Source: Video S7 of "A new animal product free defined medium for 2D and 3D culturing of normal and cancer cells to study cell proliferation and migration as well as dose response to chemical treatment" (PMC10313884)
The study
The authors describe a culture medium without animal-derived products, containing human proteins in place of serum, and try it with several normal and cancer cell lines in growth, drug-response and cell-movement assays.

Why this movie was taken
It is one of a set filming spheroids on a flat surface, made of cancer cells alone or mixed with fibroblasts, with or without paclitaxel. Here human breast cancer JIMT-1 cells and human cancer-associated fibroblasts (CAFs) were mixed, cultured 5 days on a shaker to form spheroids, then placed in a Primaria 6-well plate for 24 h before filming. No drug. Label-free phase holographic microscopy (HoloMonitor M4): colour reflects the phase shift of light, so thicker cell parts show up and very thin parts may not. The exact colour scale is not given, and no marker separates the two cell types. Single panel; the spheroid edge was set at the edge of the field. Stated as one image every 5 min for 72 h; no clock or scale bar is visible.

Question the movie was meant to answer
How do cells at the edge of a mixed cancer cell and fibroblast spheroid behave over time in this medium?

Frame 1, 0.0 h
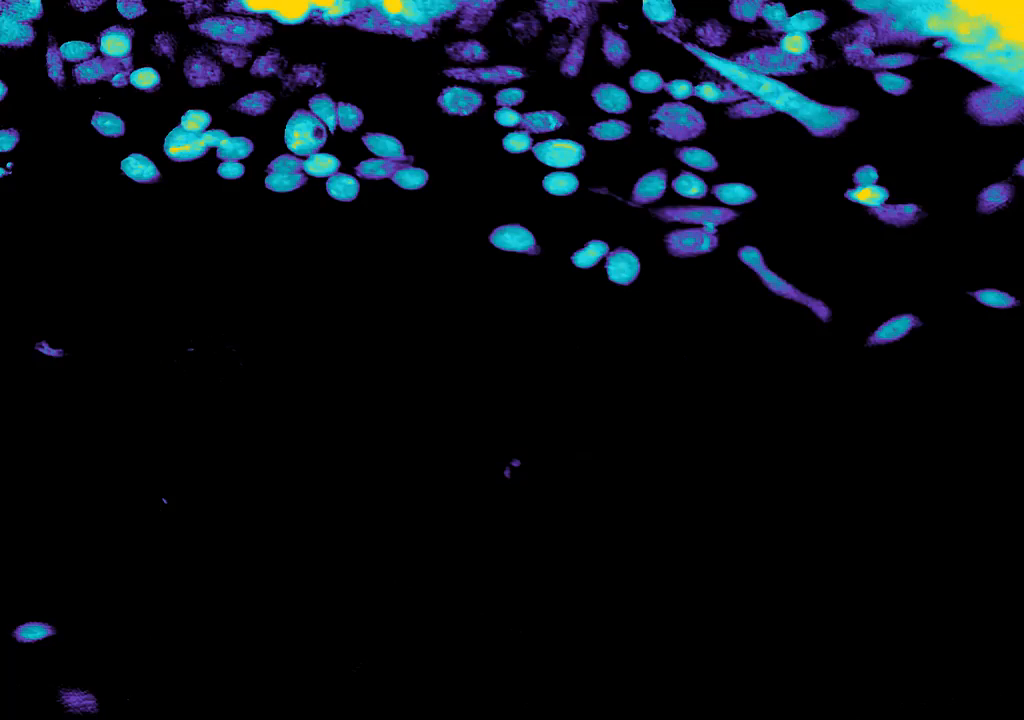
A spheroid of JIMT-1 breast cancer cells and fibroblasts is spreading from a packed three-dimensional mass onto flat plastic. In such aggregates, cell-cell adhesion holds the cells together. An adhesive surface gives integrins a competing anchorage, so edge cells can attach, extend actin-driven protrusions and crawl outward. Division can add to the outgrowth. In other co-cultures, fibroblasts also lay down and remodel matrix and secrete factors that promote cancer cell movement. This recording asks how far and in what manner cells leave the edge in medium without animal products or drug.

Spreading is already under way after the 24 h on the plate. The thickest regions, at the border of the field, are the spheroid margin, and dozens of thinner cells lie beyond it as singles and small clusters rather than a continuous sheet. Many are compact ovals, probably JIMT-1. A few are long spindles, including a large tapered cell reaching out from the margin and a slender one near the front. These could be fibroblasts, but JIMT-1 spheroids filmed alone in this medium also send out spindles and broad flat cells, so shape cannot assign identity. Very thin lamellae may go undetected, so some separated cells could be touching. Ahead lies mostly open surface, with a couple of isolated cells far out that may have settled there independently.

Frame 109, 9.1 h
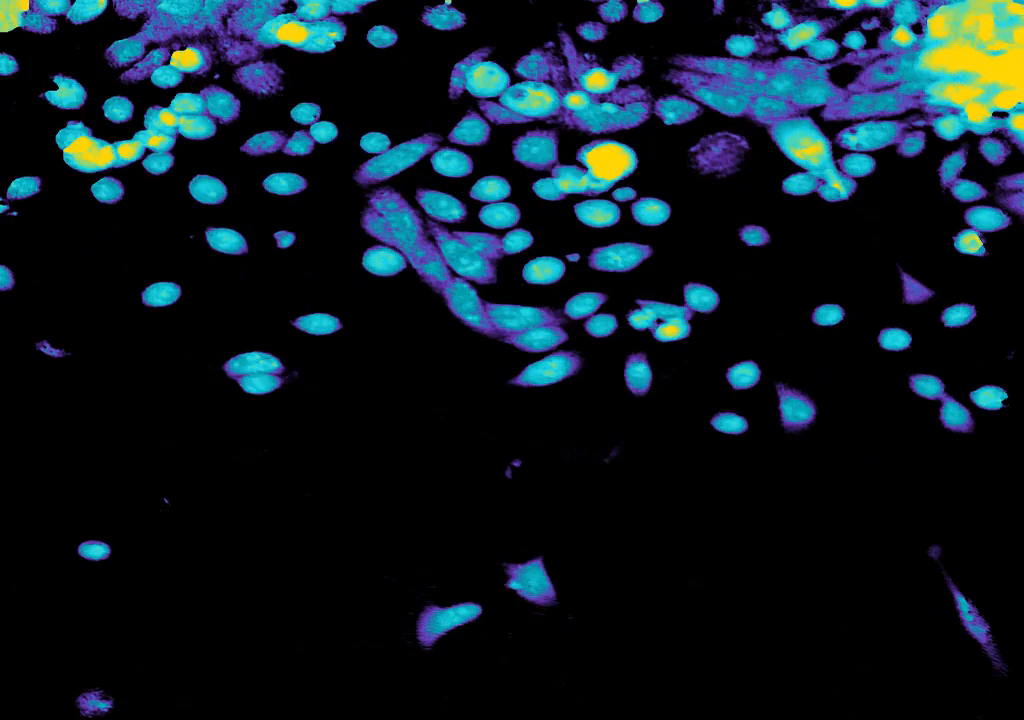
The edge keeps dispersing, mainly by crawling rather than as a closed sheet, and cells use different modes. Compact ovals spread outward with bare gaps between them. A few polarised cells go much faster: by 3 h a small chain leads the front, its first cell fanned out, and by 9.1 h two cells have run far ahead of the rest. A fan-shaped front and narrow rear suggest Rac/Arp2/3-driven protrusion with actomyosin pulling the rear. Large flat cells leave the margin around 4.6 h as a compact group, then stretch into a curved strand among the ovals. They could be fibroblasts, but JIMT-1 cells grown alone in this medium form similar cohesive flat islands. No cell is seen following them.

The large tapered cell seems to shorten and thicken by 3 h, another sign that shape is a weak guide to identity. At 8.1 h a thick cell near the margin stretches out a strand with a fanned tip, and by 9.1 h the tip stands apart as a thin fragment. Traction probably tore it off, unless an undetectably thin strand still joins them. The far-off cells look independent: one drifts back toward the spheroid, and a spindle cell comes in from outside the field. Some cells round up, but no clear division is seen in this interval.

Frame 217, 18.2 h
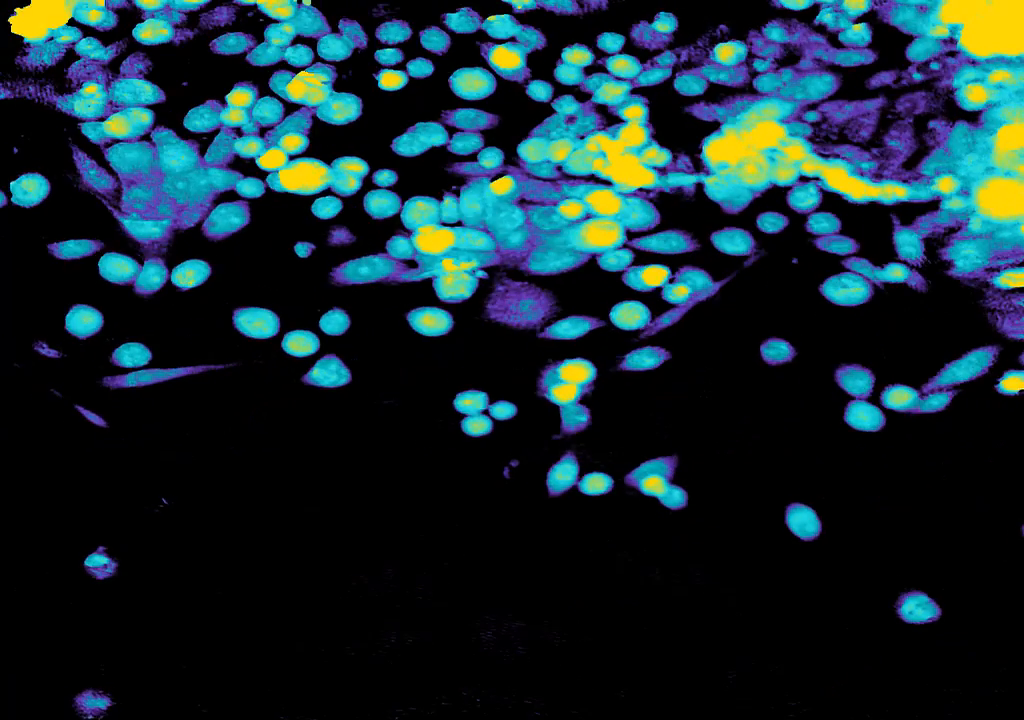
Cells now fill the zone beside the spheroid faster than the front advances, so the outgrowth becomes denser and more clustered. Ovals at the front gain only modest ground, while the two fast cells reach the field's far border by about 12 h and are gone by 13.7 h. Supply from the margin probably drives much of the crowding, but cells also divide within the outgrowth. An oval near the front splits into two by 10.5 h. A broad, fringed cell at the front pulls in its edges and rounds up at 15.5 h, stays round until 17.2 h, and gives two equal daughters by 17.4 h that are spreading again by 18.2 h. This is classic mitotic rounding, so animal-protein-free medium supports division as well as movement.

The large flat cells keep reorganising. The curved strand breaks up by about 13.7 h, so it was a temporary alignment. A second flat group moves out from the margin as a compact, pointed cohort by 18.2 h. The nearer sheet extends among the ovals, then thins and splits after 15 h, leaving thick clumps and a cord joining one clump to the spheroid. Flat cells of either type could be gathering rounded ones through adhesion and contraction, though rounded cells piling up would also look thick. Several rounded cells sit on or against flat ones.

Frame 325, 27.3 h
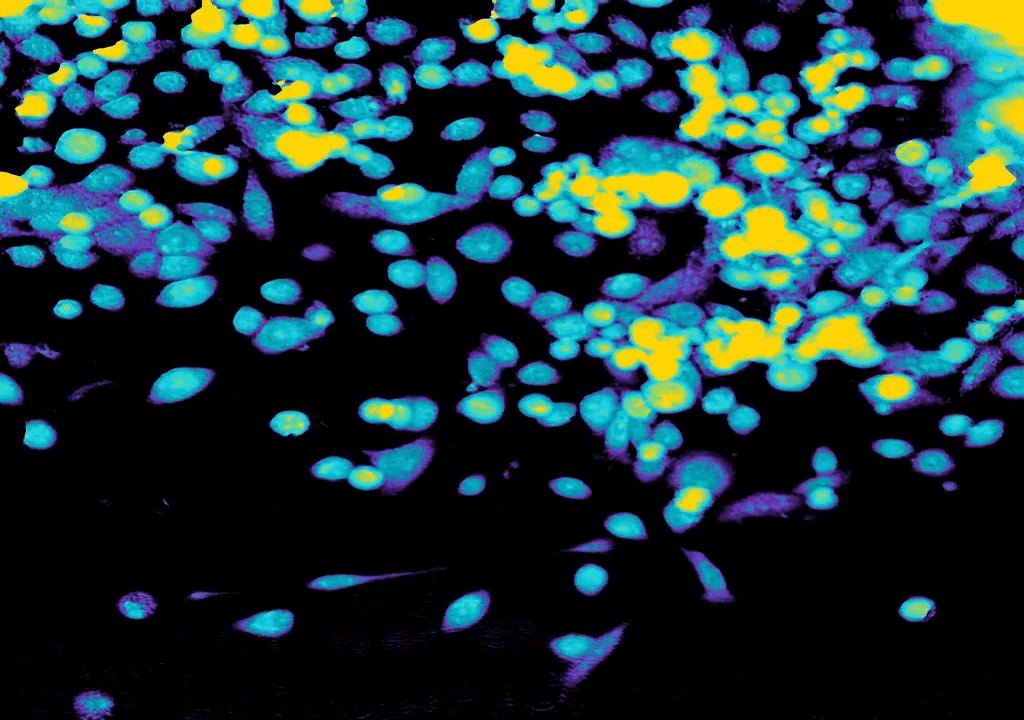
The outgrowth now advances and reorganises together, with groups forming and coming apart within hours. The front gains ground steadily, and some of its leaders are long, thin-tailed spindle cells, a shape that suggests polarised crawling with slow rear release. They may be fibroblasts, though JIMT-1 cells can take this shape too. Growth by division continues: one rounded cell among the sparser ovals beyond the margin splits into two equal daughters at about 19.0 h.

The central flat group shows how loose these assemblies are. It is compact at 19.7 h, stretches by 22.8 h, and by 24.3 h has resolved into spindles radiating from one shared point. By 25.8 h that ground is mostly bare. Probably traction by cells pulling in different directions exceeded their junctions' strength. The pointed cohort also loses its tip rather than leading an invasion.

The thick clump loses its cord to the spheroid, and the thick material rearranges into several clumps, some much farther out by 27.3 h. Flat cells lie against some of these clumps and may be hauling or gathering rounded cells, though mutual adhesion among the rounded cells could do the same. Small clusters at the front also gather, then loosen.

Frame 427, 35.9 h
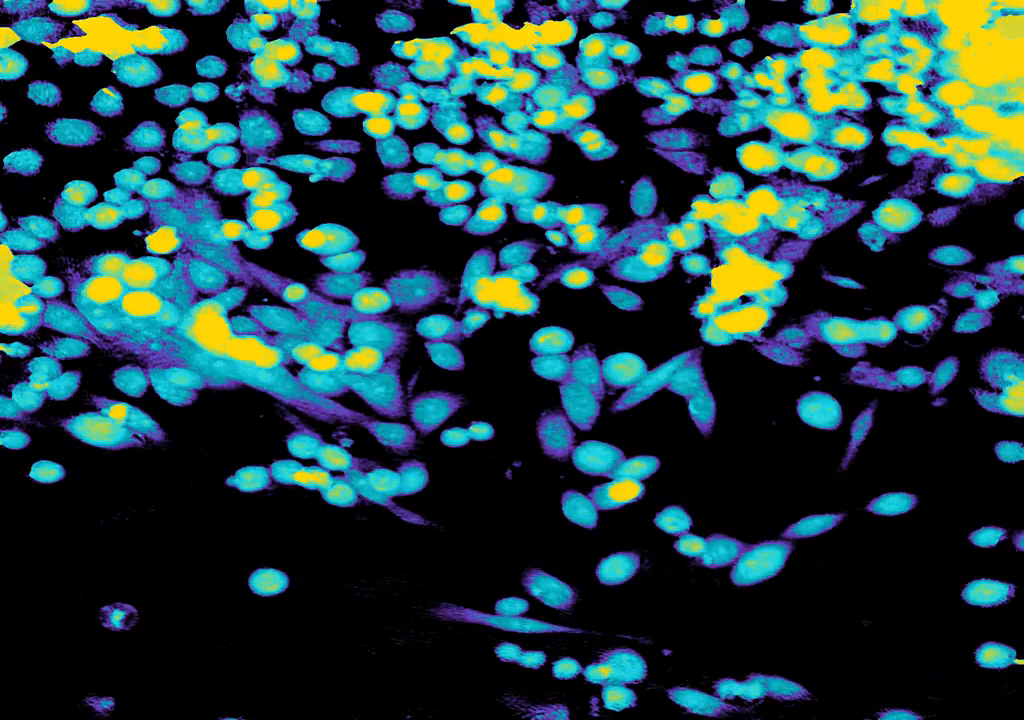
The outgrowth keeps breaking up and regrouping, and its central front now reaches the far border of the field while neighbouring stretches lag. Ovals gather around a long spindle cell at the front by 31.6-33 h, then loosen into scattered cells by 35.9 h. This fits transient adhesion to the spindle or guidance by it, but cells sharing a route would look the same.

The older flat group farther along the margin disperses by 30.2 h. A flat patch spreads there from 31.6 h, enlarges, and by 35.9 h stretches into a broad band of aligned cells with thick, rounded cells on or against it. Contractile fibroblasts aligning along shared tension could make such a band. So could a JIMT-1 epithelial island, since these cells grown alone in this medium form flat cohesive islands with rounded cells on top.

Beyond the band's tip, a cell rounds and thickens at 35.4 h and is two equal thick daughters by 35.6 h, so division adds cells far from the spheroid. The thick clumps merge by 30.2 h, split by 33 h and regroup, ending slightly nearer the spheroid, so they are not leading the advance. The margin thickens and crowds, from continuing supply and probably division.

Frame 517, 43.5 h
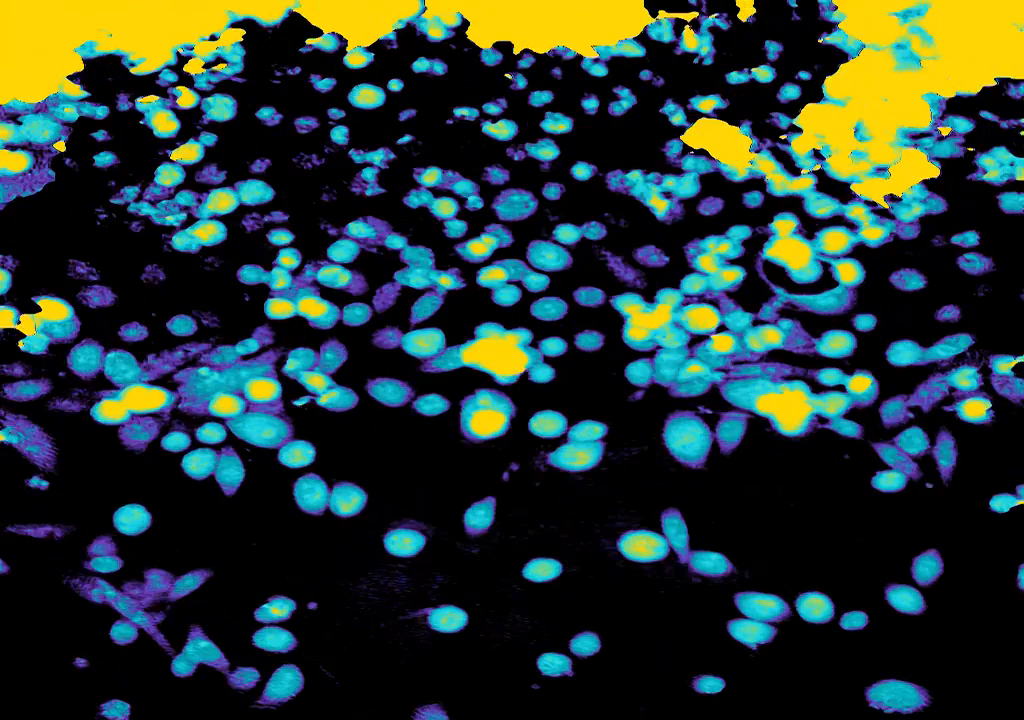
The outgrowth now spreads on a broader front, mostly as separate ovals. They fill the stretch that had lagged, so crawling still outpaces lasting cohesion. Division accompanies the crawling: three rounded cells in the sparse outer zone each split into two daughters between 37.3 and 38.3 h, so crowding is not supplied by the spheroid alone. The broad flat band bunches into a compact arc by 37.2 h, then loses its outline by 41 h, leaving a small flat patch with thick cells on it. Like the earlier strands, it probably pulled together under actomyosin tension and then came apart.

Spindle cells at the front behave differently: they link end to end by 39.7 h, then form a star-shaped cluster that persists to 43.5 h. Their long contacts would suit fibroblasts but do not prove the type, and the surrounding ovals do not follow in file. The thick clumps fuse by about 39.7 h and are split into separate clumps by 43.5 h, again reversibly.

Thick material spreads along the margin from 38.4 h, while cells beside it look smaller, fainter and sparser. The spheroid may be shifting or loosening, with some cells dying, but a phase-reconstruction error near thick tissue could mimic both changes.

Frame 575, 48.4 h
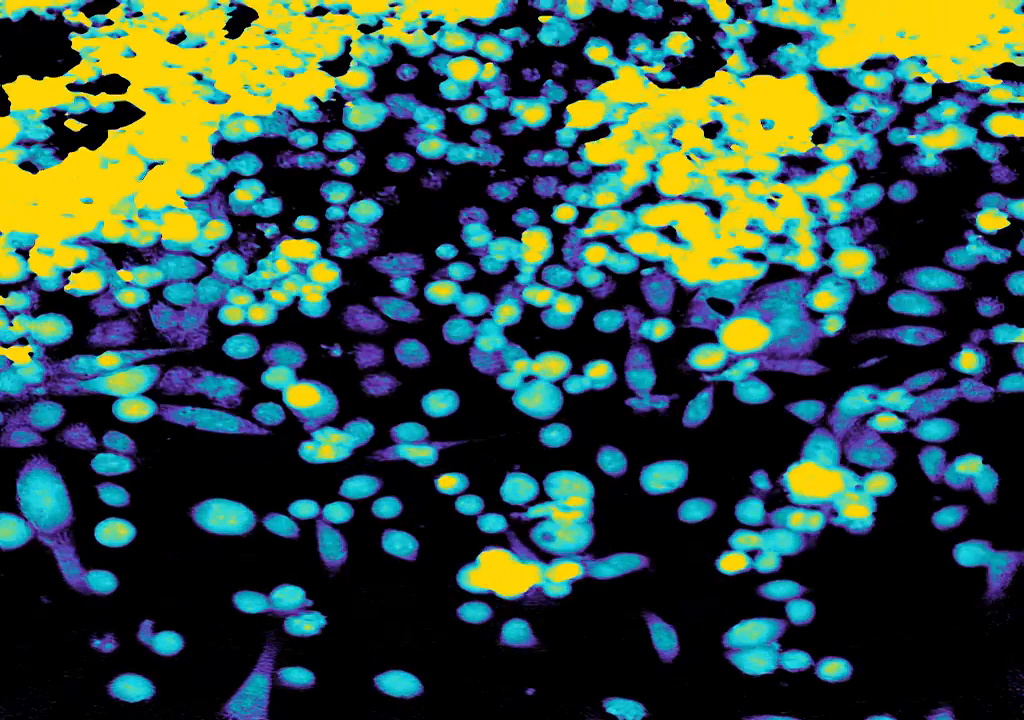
The outgrowth now carries thick clumps outward, adding transport of small groups to the single-cell crawling. The central clump swings from side to side but advances about eight oval-cell diameters in five hours and reaches what was sparse ground. A spread, elongated cell stays against it for much of the way and could be providing traction through integrin adhesions while cell-cell contacts hold the rounded cells on. Clump members crawling themselves could also move it. The neighbouring clump loosens into a chain by 46.8 h, then regathers and stops advancing. This revises the earlier view that clumps do not lead.

Behind them, rounded cells pack into a dense tongue from the margin, probably through continued supply. Division adds to the outer zone too: single rounded cells split into pairs at about 44.5 and 47.9 h. A curved cell bounding an oval space and cradling thick cells is visible until about 46 h, and at 48.4 h a broad flat cell with a small gap in it lies there, a rounded cell on it. The space could be a vacuole or a gap in a flat sheet. Ring-shaped cells also occur in the JIMT-1-only spheroid, so this need not be a fibroblast. The star-shaped spindle cluster comes apart by 46.8 h. Cells near the margin look fuller again, so their earlier faintness was probably a phase error rather than death.

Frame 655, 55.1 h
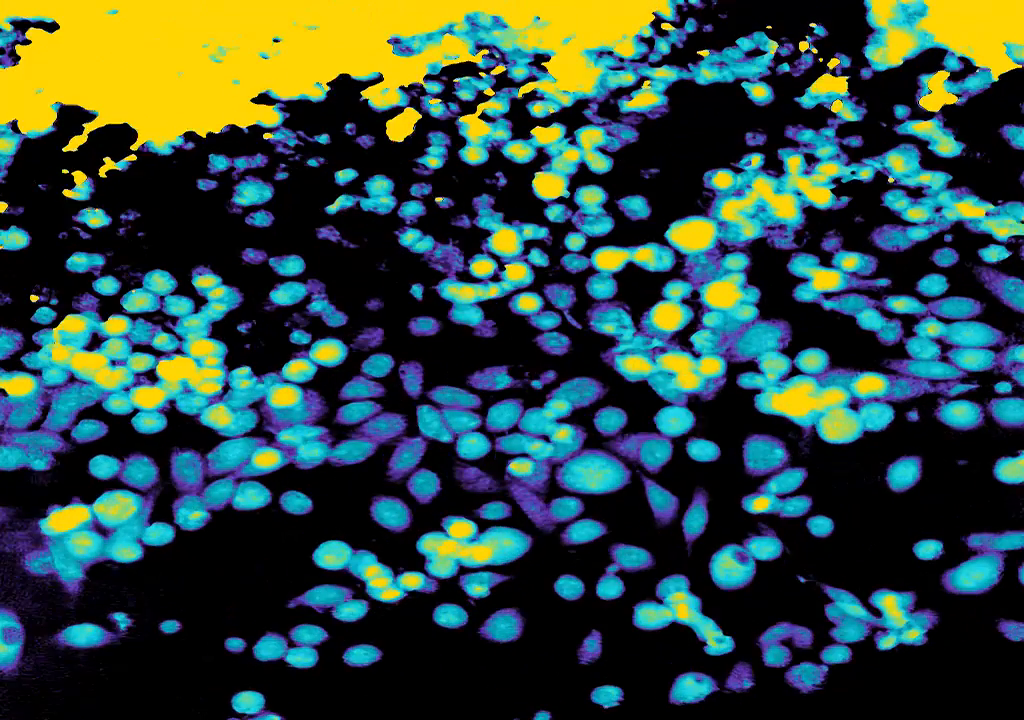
The outgrowth keeps exporting small cohesive groups while single cells fill in behind them. The central clump reaches the field's far border by 51.8 h and is gone by 52.3 h, so it stays together through sustained transport. A smaller clump, apparent from 51.8 h, drifts sideways and about two cell diameters outward. The larger clump on the flank instead persists with no outward gain, ending slightly nearer the spheroid, so cohesion alone does not set direction; traction from cells beneath or beside a clump probably does.

The tongue loosens into separate rounded cells by 51.8-52.9 h. Near its tip, a broad flat cell, of either type, remains with rounded cells on or against it, consistent with local anchorage. Farther along, rounded cells gather beside flat cells. Ovals and elongated cells now fill the middle ground more closely. Division contributes: a large cell in the outer zone, already round, splits into two daughters by 48.9 h.

The bare strip beside the margin is probably a phase error, since it held many cells 1.1 h earlier.

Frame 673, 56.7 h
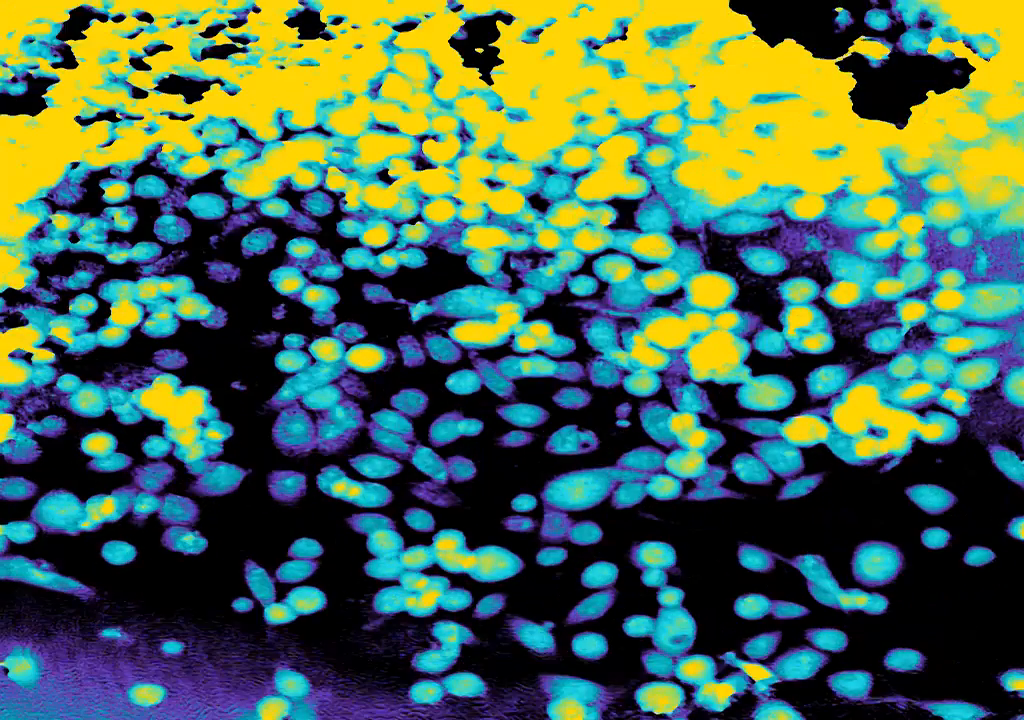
The outgrowth keeps exchanging loose gatherings for tighter clumps without gaining much ground. The broad cluster of rounded cells beyond the margin thins by 55.6 h, and a compact clump holds in that area from 55.9 h onward. Nearer the middle, the thick cells around the broad flat cell draw together into one clump by 55.9 h and stay joined. Cell-cell adhesion probably holds these clumps while flat cells supply anchorage or tension, though rounded cells simply meeting and sticking would look similar.

Flat cells form a connected band by 55.6 h. Several were already in place 10-20 minutes earlier, so the band's sudden distinctness is probably thin cytoplasm becoming detectable rather than rapid assembly. Part of it remains as a sheet with rounded cells lined along its edge until 56.4 h. It looks broken at 56.7 h, but the whole background shifts in that frame, so thin links may only be hidden. Fibroblasts or a JIMT-1 island could form such a sheet.

Cells beside the margin vanish and return within one frame, confirming the phase error, so earlier margin thickening is weak evidence for supply or division.

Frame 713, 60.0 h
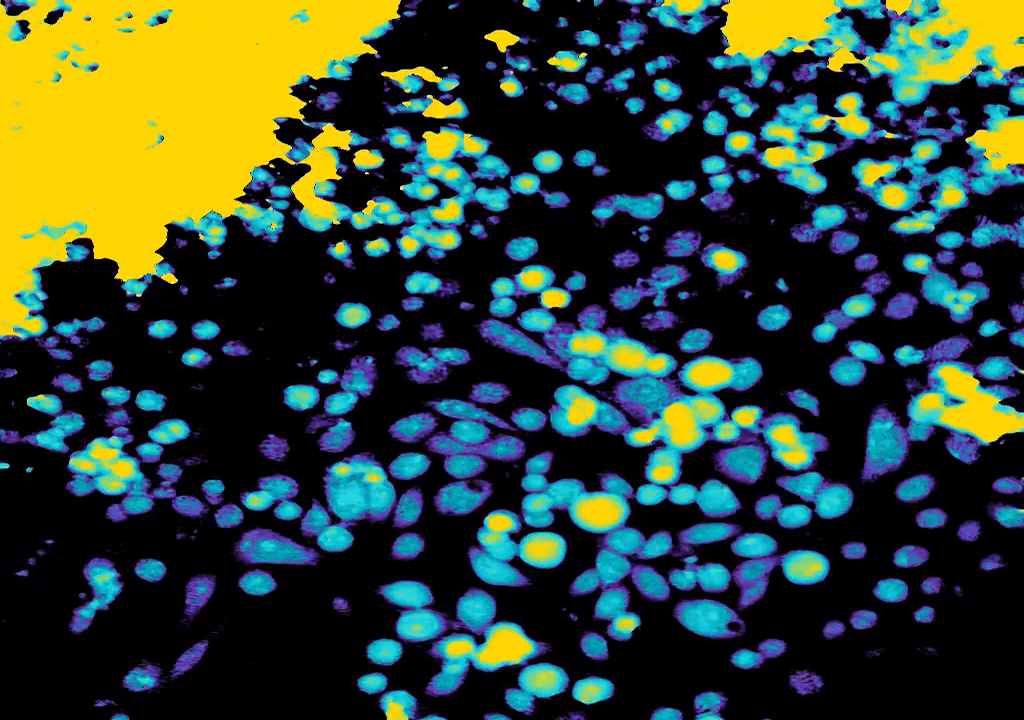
The outgrowth keeps cycling between tight and loose attachments, and one small group at the front moves outward as a unit. Thick cells there draw together by 57.2 h, narrow into a short rod by 58.3 h, and advance about two to three cell diameters by 60.0 h. Cell-cell adhesion probably keeps them joined while members or neighbouring cells supply traction.

The middle clump does the opposite: it opens into a branched chain by 57.8 h, and by 60.0 h its rounded cells sit apart around and against flat cells. Flat cells spreading and pulling beneath them could draw the clump open, though rounded cells crawling off would look similar. The earlier view that this clump stays joined therefore no longer holds. The flank clump persists without outward gain; the one at the opposite side loosens.

The flat band is again a connected sheet at 57.7-58.0 h, so its apparent break at 56.7 h was largely a detection failure. It has separated by 58.3-58.9 h, when flat and spindle cells nearby lengthen; most then shorten, without leading files. Cells fading beside the margin fit the known phase error, so this is not evidence of death.

